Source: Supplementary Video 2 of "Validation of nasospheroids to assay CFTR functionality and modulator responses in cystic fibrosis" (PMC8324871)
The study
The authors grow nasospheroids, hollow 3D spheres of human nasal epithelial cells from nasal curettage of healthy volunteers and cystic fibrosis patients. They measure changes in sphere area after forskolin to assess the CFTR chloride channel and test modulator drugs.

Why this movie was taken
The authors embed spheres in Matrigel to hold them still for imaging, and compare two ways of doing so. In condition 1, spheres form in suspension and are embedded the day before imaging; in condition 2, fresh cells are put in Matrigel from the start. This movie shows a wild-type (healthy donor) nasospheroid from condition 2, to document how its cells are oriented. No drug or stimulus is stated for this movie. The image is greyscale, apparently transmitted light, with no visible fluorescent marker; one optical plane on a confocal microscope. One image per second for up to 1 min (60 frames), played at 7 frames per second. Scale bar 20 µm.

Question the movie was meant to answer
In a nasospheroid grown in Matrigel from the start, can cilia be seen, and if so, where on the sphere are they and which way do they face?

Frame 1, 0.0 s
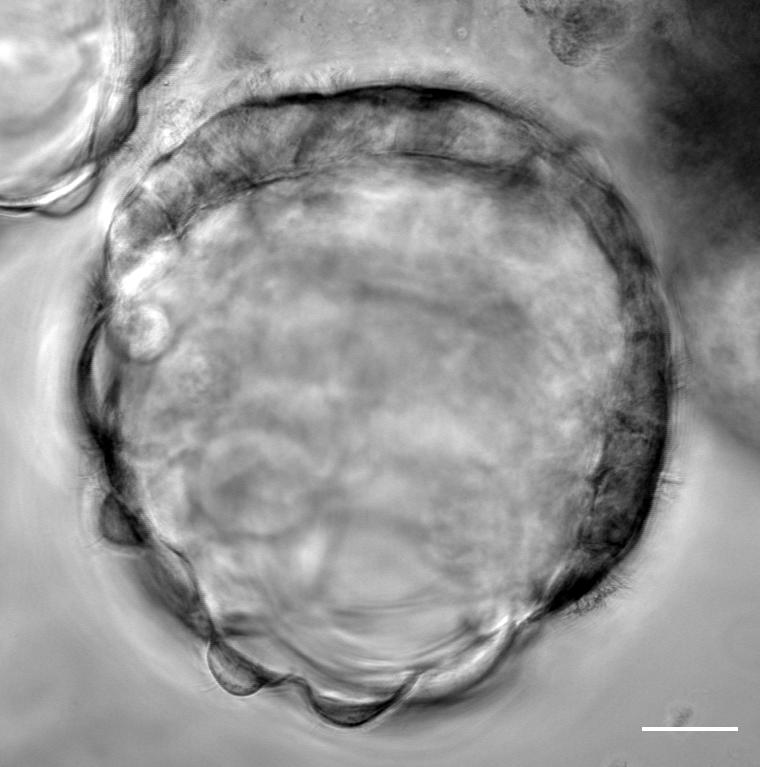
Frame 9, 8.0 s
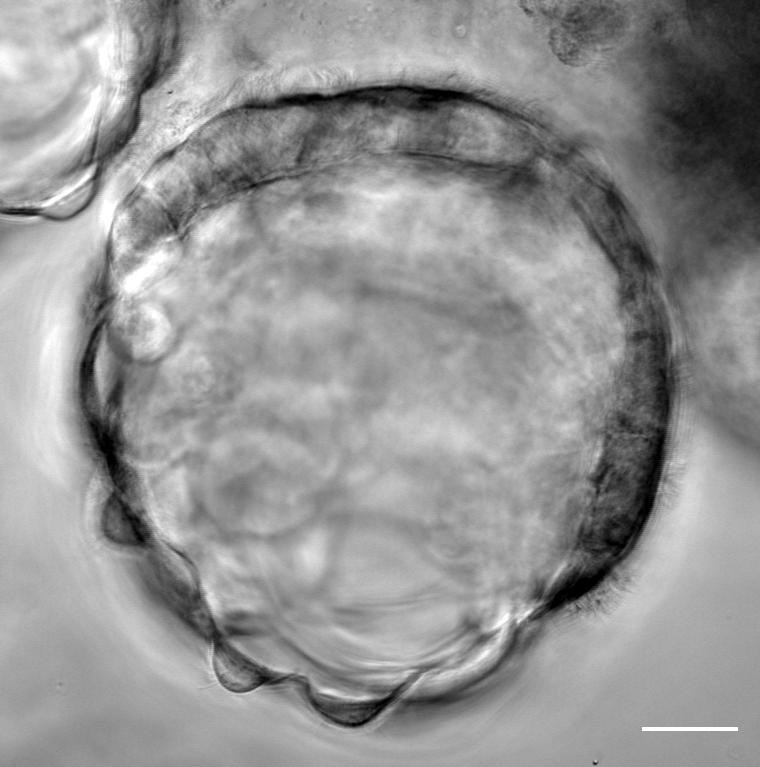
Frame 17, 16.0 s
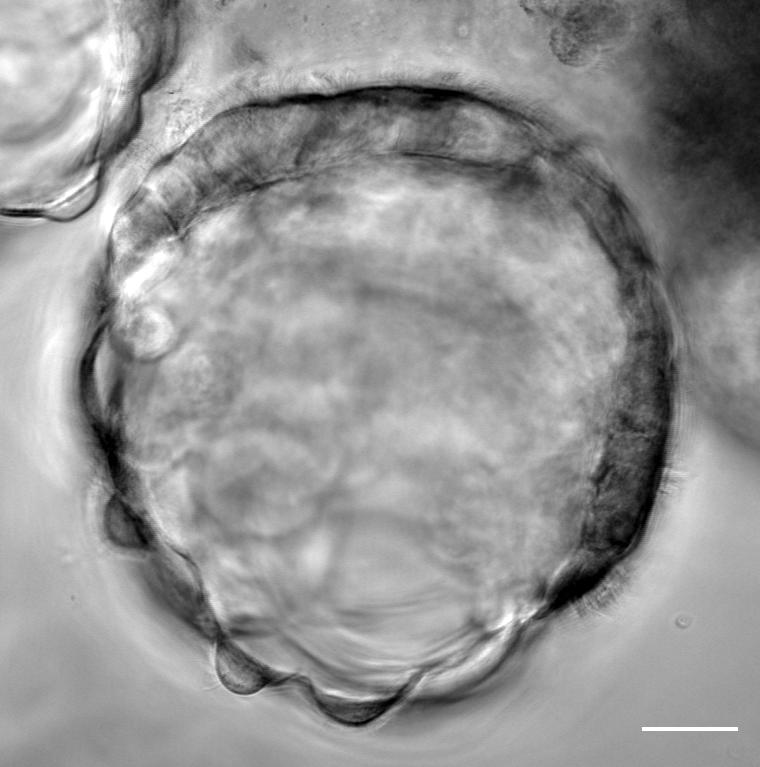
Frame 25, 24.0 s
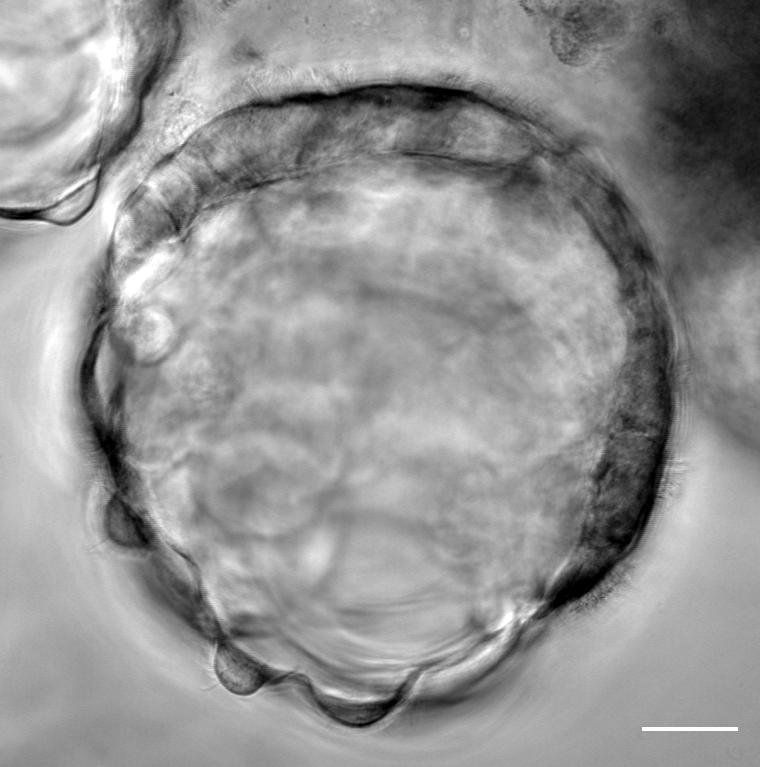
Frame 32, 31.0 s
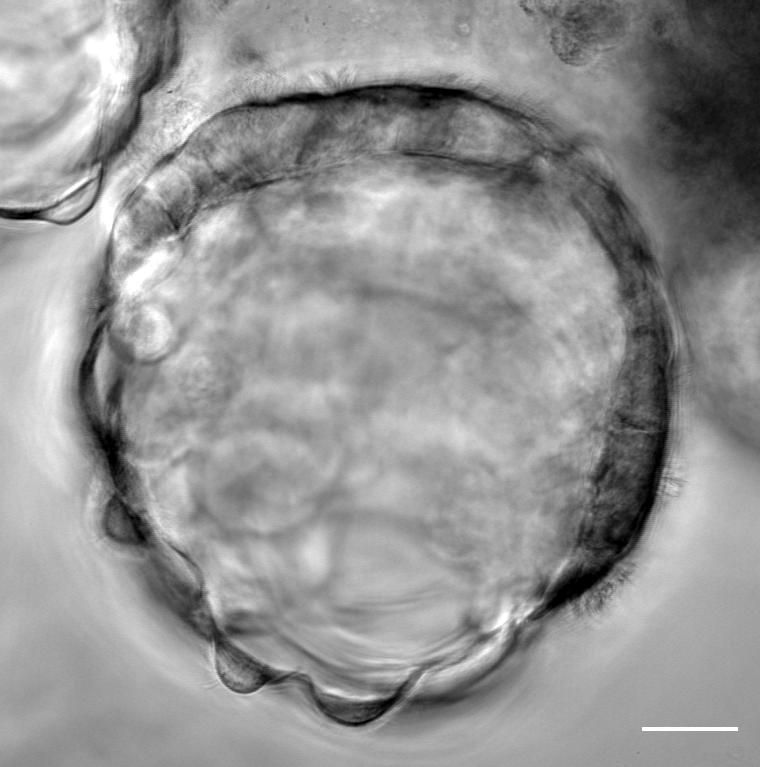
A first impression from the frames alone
A wide lumen is kept although the visible apical side faces outward. Seen: cilia project from the outer surface in several patches, none are visible on the luminal face in this plane, and yet the lumen is wide and its size is steady for a minute. Established: cilia mark the apical side, and apical CFTR secretion moves chloride and fluid to that side. Inference: outward secretion should not inflate this lumen, so inward fluid movement, perhaps sodium absorption through ENaC, may have done so. Forskolin might then shrink such a sphere or change it little, so spheres of mixed orientation would blur an area-based CFTR readout. Alternatives are that the lumen formed mechanically by folding of a sheet, or that parts of the wall outside this plane face inward.

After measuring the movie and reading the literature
Inside-out nasal sphere keeps its fluid-filled cavity
In one hollow ball of nose-lining cells, every clear patch of beating hairs was on the outside while the ball kept a wide cavity, which is the form the authors describe and the reason they measure shrinking, not swelling, after drug stimulation.

What cannot be tested comes first: these movies carry no drug, stain or third dimension, so the cause of the lumen is open. I have one sphere in one plane, plus one companion movie.

The observation is right. The sphere is a hollow shell, tall-walled at the top and right and thin and bulging below and to the left. Filaments stand on its outer face. Four of four large beating clusters lie outside the wall. Fast flicker that is unrelated from one second to the next fills 13.7% of the band outside the wall, against 0.23% of the luminal band and almost none deeper. The inside is not silent: 2.3% of luminal-band pixels fluctuate as strongly, and the rim of a bright round body moves near 190°, but this motion is correlated over time like a shifting edge. A few luminal pixels on the wall do pass both tests. A real tuft pasted onto the luminal face is found at full contrast and mostly missed at half contrast, so faint inward cilia are not excluded. The lumen takes up about 73% of the section by hand tracing and changes by about 0.3% in a minute, too short a time to say anything about transport. The condition-1 movie also shows outward cilia; its lumen cannot be judged.

The interpretation is partly supported and not new. That outward secretion should empty such a lumen, and that forskolin should shrink the sphere, is the design of the assay. The authors state that the apical surface faces outward and that fluid leaves the interior. Inner area falls to 0.473 against 0.805 for the whole sphere, and a CFTR inhibitor reverses the shrinking. Spheres grown in Matrigel from the start also shrink on average. The worry about mixed orientation is in the Discussion: no inward cilia seen, apical-inside membranes not discarded, non-responders about 30% against 20%. Most of this sphere's perimeter shows no clear beating, so its polarity is unmeasured.

What fills the lumen is inference. Sodium absorption is my leading candidate, by airway physiology and by the title of an older paper I could not read. Against a constantly needed sodium pump, the inhibitor reversed shrinking although amiloride was present (legend only). A lumen enclosed mechanically and filled slowly fits too.

The nearest independent paper opened describes nasal spheroids with outer cilia and a partly fluid-filled lumen. All six main figures were opened; Supplementary Fig. S2 could be read only by its legend.

Verdict: real, ordinary, already in the source paper.

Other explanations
1. Lumen enclosed by aggregation or folding of cells and held passively: about 0.3 as the main cause. For: spheres arise from cell aggregates; nothing changes in a minute. Against: the authors report that the lumen can empty on CFTR stimulation, though that does not show how it filled.
2. Apical-in wall elsewhere fills the lumen by CFTR secretion: about 0.1 as the main cause. For: one plane; about 82% of the scored outer perimeter carries no clear beating; half-contrast inward cilia would mostly be missed; isolated luminal pixels pass both tests; the authors cannot discard some apical-inside membranes, and non-responders are about 30% in condition 2 against 20% in condition 1. Against: no inward tuft found here, none seen by the authors, and mean condition-2 response is shrinking.
3. The cavity is a projection of out-of-focus wall: below 0.05. Against: sharp inner and outer wall edges at top and right, and hollow rings in the calcein images.
4. Outer flicker is drift or coding noise: below 0.03. Against: resolved filaments and mean lag-1 correlation 0.09 against 0.42 for luminal moving edges.

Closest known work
Nearest opened: PMC8324871, the source itself: outward apical face, inner fluid reservoir, forskolin shrinking and the mixed-polarity caveat. Left as new: only the question of what fills the lumen, which this movie does not answer.
PMC5364668 (passages opened): nasal explant spheroids with a partly fluid-filled lumen and ciliated apical surface outside. Same form; differs in being free-floating and used to measure ciliary beat. It cites Pedersen 1999, 'Fluid absorption related to ion transport in human airway epithelial spheroids', known to me here by title only (not found).
PMC10762242 (passages opened): apical-out nasal organoids in a degradable gel, mostly solid; its Matrigel organoids were apical-in and solid. It differs from this sphere, which was grown in Matrigel yet is apical-out where ciliated and hollow.
PMC7349680 (passages opened): apical-in nasal organoids that swell; opposite polarity.
PMC9089294 (passages opened): matrix-free apical-out bronchial organoids; no fluid assay in the passages seen.
PMC5752372 (Guimbellot 2017, original assay): tried, not available.

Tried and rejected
Plain temporal standard deviation was rejected as a cilia map because it lit wall edges and the neighbouring sphere. A first analysis script failed on scale-bar detection. The cutoff of 8 in a check was chosen after seeing that 7 gave luminal hits at 120-130° and outer hits at 110° and 160-200° on the bulging thin wall. Because that choice was made after the fact, I repeated the test over 12 threshold pairs with a correlation criterion and with shifted contours; the outer excess held. My earlier wording that no luminal position passes 8 was true only after angular smoothing and is withdrawn. Lumen steadiness was rejected as evidence about transport. Whether luminal fluid is at pressure was not tested.

